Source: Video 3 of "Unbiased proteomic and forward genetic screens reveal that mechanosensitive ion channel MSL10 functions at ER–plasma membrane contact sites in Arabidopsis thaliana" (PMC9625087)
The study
The authors ask how MSL10, a mechanosensitive ion channel in the plasma membrane of Arabidopsis, passes on its signal inside plant cells. As part of this they examine synaptotagmins (SYTs), a family of plant proteins anchored in the membrane of the endoplasmic reticulum (ER), in normal form and with single amino-acid changes.

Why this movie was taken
It is one of four matching time-lapses (SYT5, mutant SYT5, SYT7, mutant SYT7). This one shows the normal, unmutated SYT7 and serves as the reference for its mutant. Arabidopsis SYT7 fused to the red fluorescent protein mRFP (shown in magenta) was expressed transiently in tobacco (Nicotiana benthamiana) leaves and imaged in the lower (abaxial) leaf epidermis 5 days after infiltration. There is a single panel and only the mRFP signal is shown. Images were taken every 3 s for about 2 min; the printed clock runs from 00:00 to 01:57 min:sec. Scale bar 10 µm. A white arrowhead marks a position that the caption does not explain.

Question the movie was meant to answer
Where in the cell is SYT7-mRFP found, and how does its distribution behave over about two minutes?

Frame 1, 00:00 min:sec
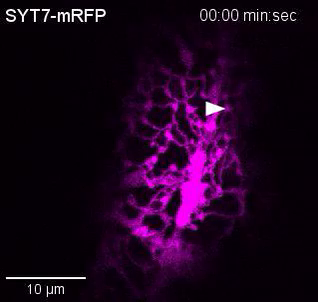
SYT7-mRFP marks the cortical ER of a leaf epidermal cell, where a large vacuole typically presses the cytoplasm into a thin layer beneath the plasma membrane. In plant cells generally, this ER is a web of tubules, three-way junctions and flat cisternae, remodelled by myosin-driven movement along actin. Some sites stay comparatively still where the ER is tethered to the plasma membrane. Synaptotagmins are anchored in the ER; the better-studied SYT1 reaches across to plasma-membrane lipids through its C2 domains and carries a lipid-transfer SMP domain. Such contacts could place SYT7 near MSL10, but no channel is labelled here. The time-lapse asks whether normal SYT7 stays in fixed places or moves with the ER, as the reference for its mutant.

At the start, SYT7 already outlines polygons of ER a few micrometres or less across, with brighter patches at many junctions that could be small cisternae, contact sites or both. An intense body about 10 µm long runs through the network, probably a cisterna or bundled ER along a cytoplasmic strand, though protein accumulation from overexpression is possible. The web fades at its edges, probably where the curved cortex leaves focus. The arrowhead points to faint signal near that margin. One frame cannot show which elements are stable.

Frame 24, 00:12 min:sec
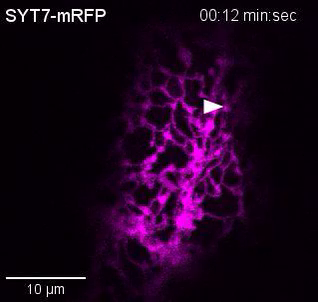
The ER is converting its largest sheet-like domain into an open mesh, and SYT7 stays on the membrane as it changes shape. The long, intense body narrows and gains a small hole near its upper end within the first 6 s. It opens most between 9 and 12 s, leaving perforated, branching membrane and a compact patch at its lower end. Such lability fits a cisterna or bundled ER better than the solid protein aggregate I considered earlier. Membrane was probably drawn into tubules or carried off by actin–myosin streaming; some may have left the focal plane, although neighbouring tubules stay sharp.

Beside it, tubules on the arrowhead side rearrange into new narrow polygons. The polygons farther up largely keep their layout, and several bright junctions, as well as the faint spot at the arrowhead, persist. Those junctions could be tethered to the plasma membrane, but 12 s of persistence cannot distinguish tethering from slow ER movement.

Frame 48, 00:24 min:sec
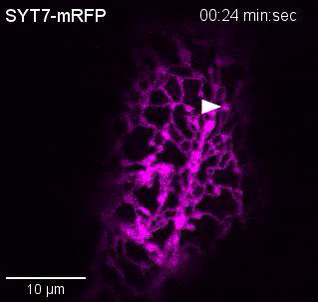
The ER is reshuffling membrane between bundles, sheets and tubules within seconds, and SYT7 follows it. The opening of the central body I described was not one-way: by 15 s it has refilled as a thick bundle, then from 18 s it thins, leaving by 24 s a slender strand that joins several compact patches. The straight strand suggests ER drawn along an actin cable, though actin is unlabelled.

Beside the strand, away from the arrowhead, fine arched tubules appear at 21 s, and by 24 s a bright, sheet-like domain about 4 µm across occupies that area. Membrane probably streamed in or tubules coalesced; entry from a deeper plane is also possible. On the arrowhead side, narrow polygons open into larger ones, probably by tubule sliding and junction fusion.

The upper polygons keep their basic layout, and the spot at the arrowhead stays in place while ER nearby rearranges. This makes anchoring there more plausible, without showing plasma-membrane contact.

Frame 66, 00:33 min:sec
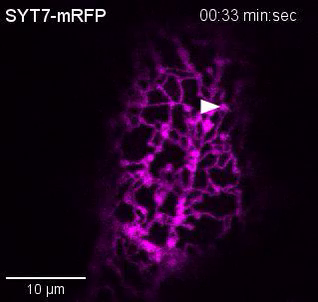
The ER is now dispersing the sheet-like domain that formed by 24 s, so that patch too was a transient store of membrane. Its arm toward the central strand disappears within 3 s, and the remainder shrinks more slowly into knots and thin tubules by 33 s. A small SYT7 punctum left in the cleared gap stays almost in place from 27 to 33 s, perhaps a tubule tip or a held junction.

The upper part of the strand also splits by 27 s into several fine tubules fanning from the compact patch midway along it, which persists although its small central hole closes. Probably the ER bundle loosened from its actin track, or tension on it fell; loss of some membrane from focus could contribute. On the arrowhead side, tubules keep sliding and merging into larger polygons.

The upper polygons keep their layout with only slight straightening, and the arrowhead spot persists at 33 s. SYT7 thus labels both fast-remodelling and persistent ER, rather than only fixed sites.

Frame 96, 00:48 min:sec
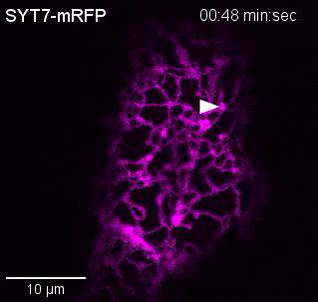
The ER is spreading its central bundle back into tubular network while gathering membrane elsewhere, and SYT7 stays on both forms. The patch midway along the strand, which I noted as persistent, stretches along parallel tubules at 36 s, then shrinks and by 48 s has largely become fine mesh. It was therefore a slow-turnover store rather than a fixed site. New tubules cross the adjacent cleared gap by 45 s, and small polygons fill the region just below the upper network, probably through tubule extension and junction fusion.

The strand's lower patch stays put, but the knot below it thins away by 45–48 s. Nearby, patches merge into a thick oblique bundle, perhaps drawn together along actin, though membrane could also enter from another plane. The large polygon on the arrowhead side gains a straighter upper edge, suggesting tubule sliding or tension.

The upper polygons and arrowhead spot persist through this turnover. For the spot, 48 s of persistence strengthens the case for anchoring, though plasma-membrane contact remains untested.

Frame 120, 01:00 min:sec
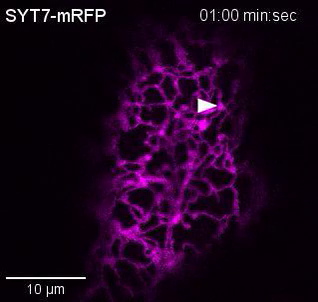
The ER is taking apart its newest bundle and drawing membrane into a new strand, and SYT7 remains on both. The thick oblique bundle I described at 48 s splits into two patches by 54 s, partly rejoins at 57 s, and by 60 s has become branching tubules around small polygons. It was another brief store, and its reversal suggests membrane shuttling along a shared track, probably actin, although passage through focus could add to the flicker. A second bundle nearby fans toward the cell's middle at 54 s, breaks into patches at 57 s, then partly re-forms.

The strand's lower patch shrinks but holds its position. By 60 s a straight strand rises obliquely from it, replacing the parallel central tubules, while the straight upper edge of the large polygon is lost, probably by sliding or detachment. A short, blunt tubule beside the patch, already there at 30 s, stays almost still, so its free end has neither grown nor retracted for half a minute.

The upper polygons deform slightly without losing their layout, and the arrowhead spot persists at one minute. The patch, like the spot, may be anchored, but its dwindling signal shows that a steady position does not mean a fixed amount of SYT7.

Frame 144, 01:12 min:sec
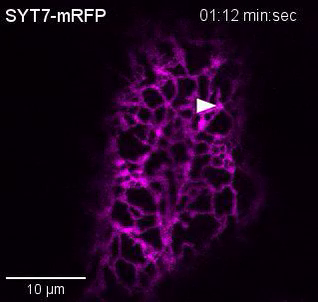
The ER adds a new connection while its central bundles keep assembling and dispersing, and SYT7 labels both. On the arrowhead side, a tubule with a free end hangs into the large polygon by 66 s. It reaches the opposite edge by 69 s and by 72 s divides the space into two closed polygons. This is probably tip extension, driven by myosin or a growing cytoskeletal end, followed by fusion into a new three-way junction; the edge it joins straightens, as if under tension. Just above it, tubules that had enclosed slanted, uneven cells since about 48 s settle from 63 s into a honeycomb of polygons about 1 µm across.

The oblique strand breaks up at 63 s, partly refills as a thick bundle at 66 s, then disperses, with parallel tubules back in the centre by 72 s. The lower patch spreads along the strand below it, so SYT7-labelled membrane can leave that site.

One upper polygon becomes two smaller ones from 66 s, so that region is slower rather than fixed. The arrowhead spot and the blunt tubule still hold their places while neighbouring ER rearranges.

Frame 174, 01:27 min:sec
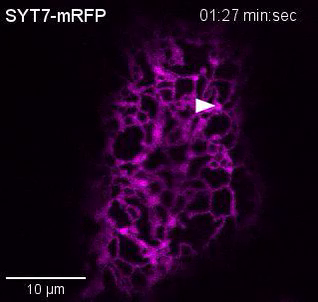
The ER dissolves its central strand into small-polygon mesh, and its slower regions now remodel too, with SYT7 following both. The parallel tubules converge into a V by 78 s, membrane spreads between the arms, and by 87 s irregular polygons replace them. The strand's lower patch empties to a thin tubule by 75 s, yet a small knot fills the same junction, beside the blunt tubule, by 87 s. The membrane there was transient, but the site may be held. Nearby, a perforated cluster condenses at 75–78 s, then shrinks while signal appears below it, suggesting flow along that edge, perhaps driven by myosin.

A small closed loop on that side, present since about 40 s and pulled narrow at 66–72 s, opens again by 75 s and keeps its place. Farther up, a tubule that had begun to cross a large polygon at 72 s is gone by 75 s and the polygon rounds by 78 s, probably by junction sliding or detachment under membrane tension. Several upper polygons are rebuilt, so their earlier stability was only relative.

The arrowhead spot holds while a curled tubule appears above it by 87 s. The honeycomb of tiny polygons on that side, and the new three-way junction from 72 s, also persist; anchoring or simply less local pulling could explain this.

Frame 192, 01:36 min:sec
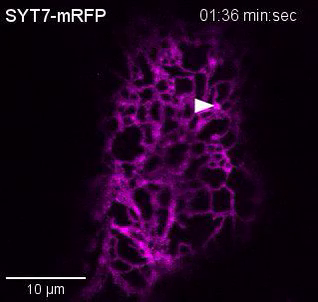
The ER assembles a strand more than 10 µm long and takes most of it apart within seconds, with SYT7 on the membrane throughout. A band gathers between the arrowhead side and the cell's middle at 90 s, and by 93 s a continuous oblique strand runs to the lower network. By 96 s its middle has become open mesh, leaving a short bundle below that runs through the junction beside the blunt tubule, where the lower patch sat before. Membrane was probably drawn along an actin track by myosin and then released, though a cytoplasmic strand crossing the focal plane could look similar.

On the opposite side, a perforated sheet and thick bundles appear between 93 and 96 s. The small loop there is lost by 93 s, after about 50 s in one place, so long residence did not mean it was fixed. Several upper tubules also become smaller polygons.

The polygon beneath the arrowhead flattens, yet the spot, tiny-polygon honeycomb and newer three-way junction persist. SYT7 holding its place therefore appears local, with anchoring still inferred.

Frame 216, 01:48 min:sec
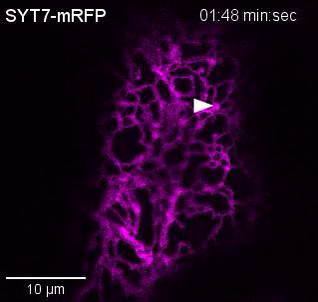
The ER undoes the connection it made by 72 s by sliding it aside, while the tiny-polygon honeycomb just above holds. The junction of the tubule dividing the large polygon on the arrowhead side moves about 1 µm along the edge by 99 s and reaches the polygon's outer wall by 102 s, leaving the tubule oblique. By 108 s it has closed up against the upper corner, and one wavy-edged polygon remains. The three-way junction was therefore long-lived, about 30 s, rather than fixed. Such sliding would shorten tubules under tension, although a cytoskeletal pull is equally possible.

In the cell's middle, the short bundle thins at 99 s, refills by 102 s and lengthens by 108 s into a strand that curves into this polygon's edge, so membrane may again have shuttled along an actin track. On the opposite side, the perforated sheet opens into strands, while the thick oblique bundle below stays.

The arrowhead spot persists, and so does the blunt tubule, fainter but unmoved. SYT7 again marks both mobile and locally steady ER, with anchoring still unproven.

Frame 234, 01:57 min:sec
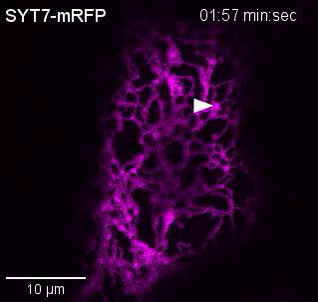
The ER is still breaking up bundles and gathering membrane into sheets as the movie ends, with SYT7 on every form. The central strand loses its upper half by 111 s, then a compact patch swells midway along it at 114 s, probably from membrane sliding along an actin track, though entry from another plane is possible. The patch sits at the junction beside the blunt tubule, where the earlier lower patch emptied and refilled, so membrane repeatedly gathers there. The thick oblique bundle I described as staying breaks into beads and mesh by 111 s, so it too was transient. By 117 s a triangular sheet 3–4 µm across occupies its lower end, probably by tubule coalescence.

The upper network now joins in: a sheet fills part of a square polygon and a thick wedge forms just above the arrowhead. The spot there nevertheless holds, while the honeycomb deforms but persists.

Over two minutes, SYT7 is carried on a mobile network with typical cortical ER form and also labels a few steady sites. These could be ER–plasma-membrane contacts, but confirming that would need a plasma-membrane or contact-site marker, and an ER marker would be needed to show whether SYT7 covers the whole ER.

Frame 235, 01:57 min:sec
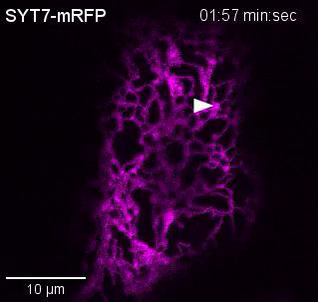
The ER shows no further remodelling here because no time has passed: the clock still reads 01:57, and every SYT7-labelled sheet, tubule and junction matches the previous image, so this is the last time point repeated. The stillness says nothing about the ER pausing or the arrowhead spot being anchored. In live ER that had been rebuilding bundles within 3 s, a real interval would almost certainly have shown some movement.

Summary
SYT7-mRFP sits on a cortical membrane network with the form of plant ER: tubules, three-way junctions, sheets and bundles. Its remodelling probably reflects myosin-driven pulling along actin, tubule fusion and local tethering, none of which was labelled. At 00:00 much membrane lay in an intense body about 10 µm long. This body opened by 00:12, refilled at 00:15 and thinned to a strand by 00:24. A sheet about 4 µm across formed at 00:24 and dispersed by 00:33. Bundles then repeatedly formed and broke up, including a strand over 10 µm long that existed at 01:33 and was largely mesh by 01:36. One tubule crossed a large polygon by 01:12; its junction slid aside from 01:39 and the connection was lost by 01:48. A small loop held for about 50 s before it was lost by 01:33. The upper polygons changed more slowly, but they too were rebuilt. The arrowhead spot, a blunt side tubule and, once formed, a cluster of tiny polygons persisted. At 01:57 membrane was gathering into new sheets. Such turnover lets the ER redistribute membrane within seconds while retaining a few longer-lived sites.

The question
The movie answers this partly. SYT7-mRFP lies on a cortical, ER-shaped network, clearest at 00:33, 01:12 and 01:36. Bundles and sheets turn over within 3–15 s (00:00–00:33, 01:30–01:36), while the overall layout is lost more slowly: images 3 s apart correlate at 0.84, 30 s apart at 0.63 and 90 s apart at 0.42. The arrowhead spot is seen throughout. The arrowhead moves with it as the view of the cell drifts by about 1.6 µm, so the spot is steady relative to nearby cortex, not to the image. Stable ER–plasma-membrane contact is therefore plausible: in Arabidopsis, SYT7 (CLB1) co-purifies with the tether SYT1 and has a similar beads-and-strings pattern (PMC7337092). It remains unproven here without a plasma-membrane or contact-site marker, and without an ER marker SYT7's coverage of the ER is unknown. One cell cannot show typical behaviour. In the matching mutant SYT7 movie, an ER-shaped network and an arrowhead-marked spot also last to 01:57, but that cell loses more than half its signal, so remodelling rates cannot be compared.

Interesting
1. The arrowhead spot brightens about 1.6-fold in the first 36 s, then stays roughly level. Other structures along the same margin also brighten, while the upper network barely changes, so the margin coming into focus is more likely than SYT7 recruitment; confidence is moderate. Drift-corrected z-stacks with a plasma-membrane or VAP27 marker, plus photobleaching, would separate these.

2. Polygons about 1 µm across settle into a honeycomb by 01:12–01:15 and deform little to 01:57 (median correlation with 01:15 is 0.80, against 0.45–0.59 in the same-sized central, upper and lower patches compared). The blunt tubule also stays put, and membrane empties from and returns to the junction beside it (01:15, 01:27, 01:54). These could be tethered sites or places with little pulling; I am sure of their persistence, not the cause. Latrunculin B produces a relatively static ER network in other plant cells (PMC4033215), so persistency mapping with contact-site markers before and after the drug would test this.

3. The large opening body is never rebuilt at comparable size, although smaller bundles and sheets recur. The ER may be relaxing after mounting or illumination, or this may be ordinary fluctuation or focus; confidence is low. Longer volumetric movies with a luminal ER marker, varied rest times and light doses, and native-promoter SYT7 would test this.

